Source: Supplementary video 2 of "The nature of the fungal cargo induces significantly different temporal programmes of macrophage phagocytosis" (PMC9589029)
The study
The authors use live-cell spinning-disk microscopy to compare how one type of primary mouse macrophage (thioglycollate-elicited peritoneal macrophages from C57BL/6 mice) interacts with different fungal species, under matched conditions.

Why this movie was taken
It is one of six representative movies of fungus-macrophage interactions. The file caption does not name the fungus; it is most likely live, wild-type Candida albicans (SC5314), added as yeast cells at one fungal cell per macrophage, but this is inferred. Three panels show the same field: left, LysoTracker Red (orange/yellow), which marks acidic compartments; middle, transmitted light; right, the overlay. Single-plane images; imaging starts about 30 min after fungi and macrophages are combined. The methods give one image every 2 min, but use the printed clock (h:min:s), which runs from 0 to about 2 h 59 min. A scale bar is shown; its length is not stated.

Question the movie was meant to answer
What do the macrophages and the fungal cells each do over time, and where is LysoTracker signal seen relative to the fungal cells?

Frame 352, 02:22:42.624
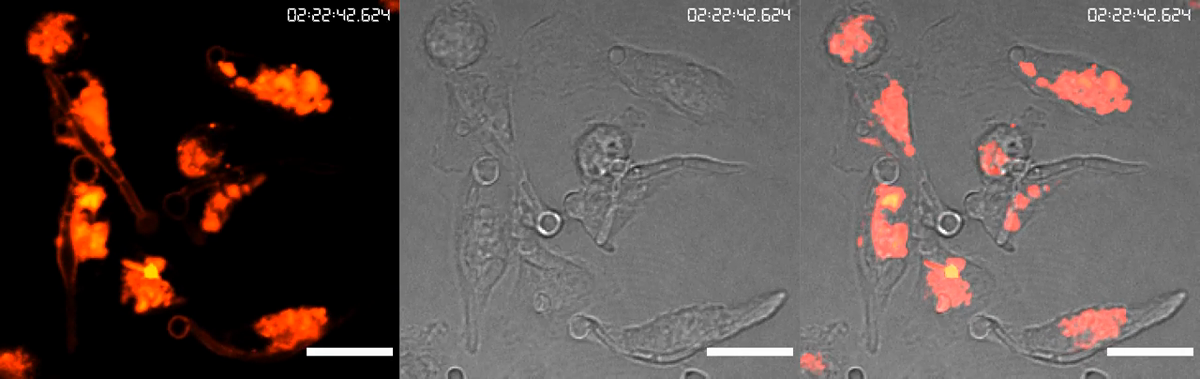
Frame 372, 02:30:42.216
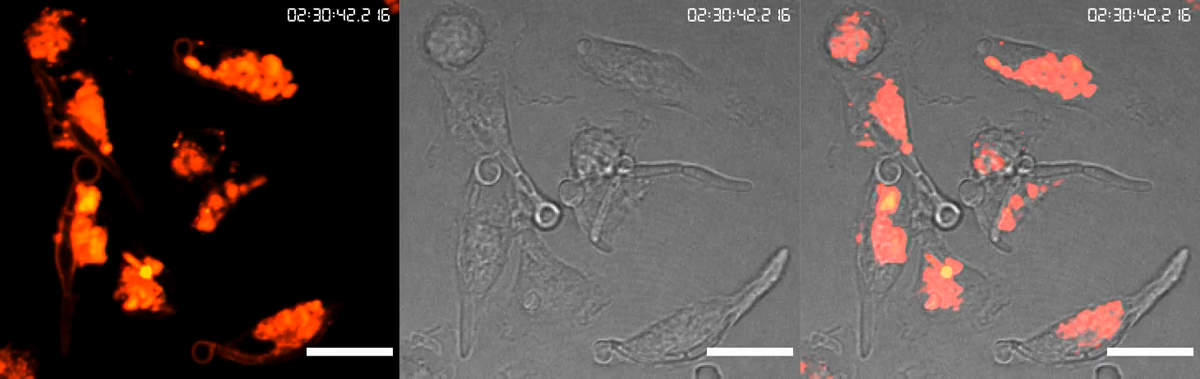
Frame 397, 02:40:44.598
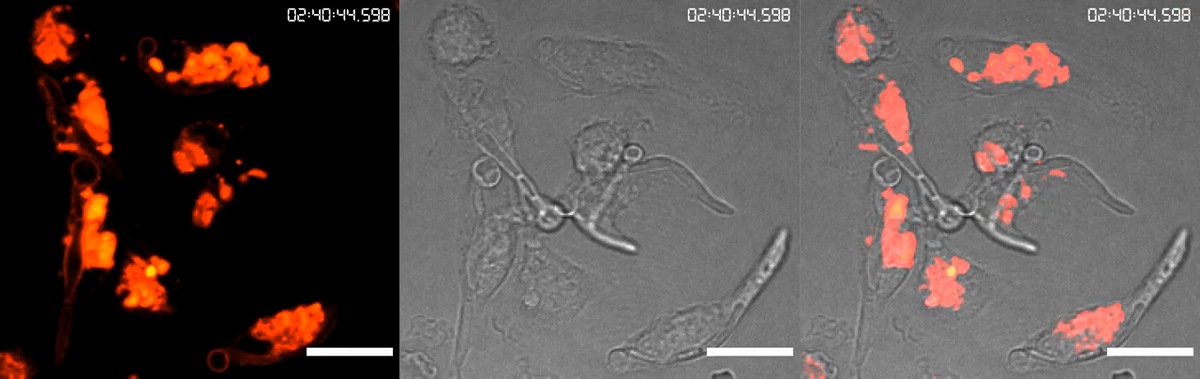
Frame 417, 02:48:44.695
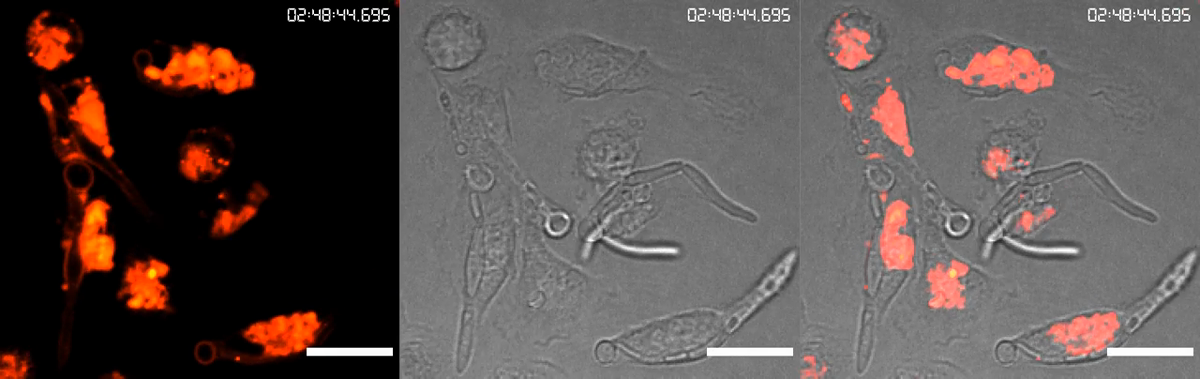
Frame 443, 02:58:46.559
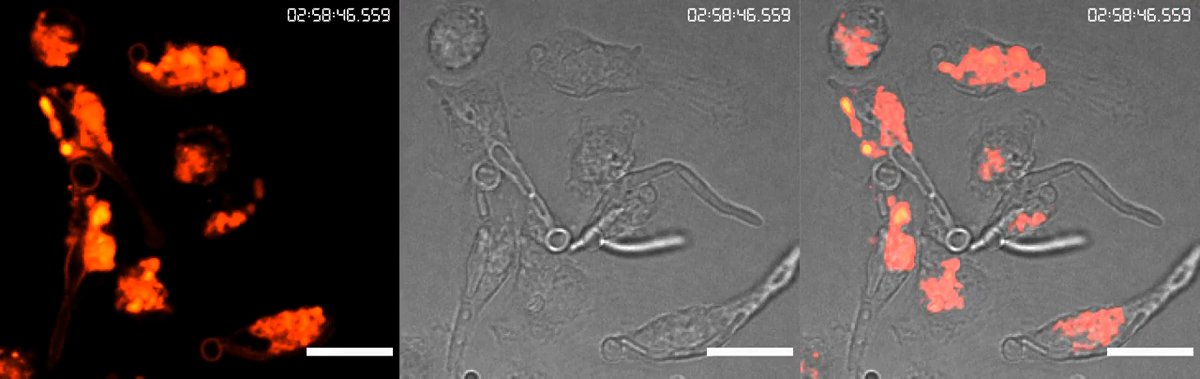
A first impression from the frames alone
Dye fills a fungus segment by segment, filament first and yeast body last. Seen: one elongated segment starts to fill at 2:48:44, the filament is filled by 2:50:43, and the small yeast body becomes solid bright by 2:52:44. At 2:52 and 2:58 the filament segment and yeast body are separate bright masses with a dimmer link between them. Inference: permeability may begin in a filament compartment and spread through or past a septum, rather than the whole fungus failing at once. Two-minute sampling gives only a few points, so the sequence needs confirming.

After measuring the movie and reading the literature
Dying swallowed fungus fills with dye tip first
In one fungus inside a living macrophage, the far end of the filament took up an acid-seeking dye one image (about two minutes) before the rest; two other fungi in the same movie did not clearly show that order.

What is missing comes first. A claim that death starts in one compartment and crosses septa needs a septum marker, a death dye and faster or 3D imaging, and this file has none. The repeat test that could be run did not support a general order: of three fungal fill events in this movie, one is distal-first, one is simultaneous at 2-min sampling, and one is hidden by host lysosomes. The five other movies showed no filled filament in the frames sampled.

What is seen concerns one short filamentous fungus, probably Candida albicans, in a living elongated macrophage. In earlier sampled images its interior is dark with a faint halo. Each image is repeated about five times, so the sequence rests on successive 2-min images. At 2:46 all parts are dark. At 2:48:44 the distal filament is filled (326 on the display scale), with mid filament 103 and yeast 76. At 2:50:43 they read 443, 362 and 331, and at 2:52:44 the yeast reaches 463. Two stationary dips divide three bright segments. Distal-first is therefore real here, by one image. 'Mid filament, then yeast' is not resolved: both turn on in the same interval. A gradient along the mid filament at 2:48:44 also speaks against strict segment-by-segment filling.

Focus, gain and bleaching are unlikely for the dye itself: image sharpness, host dye and an adjacent dark fungus stay steady.

The yeast may have shrunk before it filled. Its ring goes from 7.0 px (three images) to 5.25 at 2:48:44, and the surrounding dye halo moves in from 8 to 5 px. Against this, similar ring fits gave 5.0 px at two much earlier times, one with a clearly dark lumen; the filled disc is not clearly smaller; and the neighbour failed as a size control. A second fungus shrank from about 10.5 to 7.5 px on filling, without a resolved lead. I treat early collapse as a possibility only.

The source paper uses the dye for phagosome halos; in the passages and eight figures I opened it does not show filling of fungal compartments. A later paper from the same group, PMC11482207, reports single hyphal compartments becoming LysoTracker-permeable as a sign of death. Compartment filling is therefore known. What remains is one example of distal-first order, whose cause, whether sequential failure or one collapse with unequal dye entry, cannot be told from this movie.

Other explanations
(1) One whole-fungus failure, dye reaching the yeast later through access or geometry (about 45%). For: gradient at 417, mid and yeast rising together, possible yeast shrinkage by 417. Against: fixed dips between segments.
(2) Tilt or focal-plane entry (about 12%). For: single plane; out of focus at 387-397; ring radius varies with focus or fit. Against: at 402-427 the lumen goes from dark to bright while sharpness is unchanged.
(3) Host lysosomes packed round the filament (about 7%). For: puncta beside it beforehand. Against: the yeast becomes a solid disc at 463, host lysosomes about 350.
(4) Codec, gain or bleaching (under 3%). Against: steady host and neighbour signal.

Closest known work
Nearest: PMC11482207 (opened), same group, macrophage type and dye, also 2 min imaging. It reports internalised C. albicans compartments becoming permeable to LysoTracker Red, with growth arrest, refractive-index change and GFP loss; at least one permeable compartment in 70% of non-swollen and 30% of swollen filaments, with some whole-filament deaths. Same: compartment-level dye entry. Left as new: only the order of filling along one filament (n = 1), which I did not find in the passages read.
PMC8053999 (opened): macrophages fold and damage hyphae at septa; no filling order in the passages read.
PMC5519613 and PMC5745230 (search abstracts only): septal compartments and pore plugging in other ascomycetes.

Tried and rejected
(a) Repeat in event A (lower-left macrophage, about 0:34-0:48): yeast 421 and filament 434 bright in the same image (94), no order resolved. Its yeast radius is 10.5-11 px at 70-85 and 7.5-7.75 at 94-109; the 7.25 at frame 90, when the yeast was still dim, is a weak out-of-focus fit. An odd fit of 5.0 at frame 65 shows the method can fail.
(b) Event B (about 1:22-1:30): filament 63, 184, 306 at 209-219, but the yeast overlies host lysosomes (349-366), so unreadable; ring fits there scatter from 4 to 7.25 px and are not used.
(c) Other movies: mmc1 has a yeast brightening over about 14 min, mmc3 a few filled yeasts; no filaments to test.
(d) The neighbour's transmitted-light ring fit failed as a size control, so focus-caused size change is not excluded. Target fits at 432-442 (4.0 px) are low contrast and unused.
(e) Counts of saturated pixels mostly picked up host lysosomes.

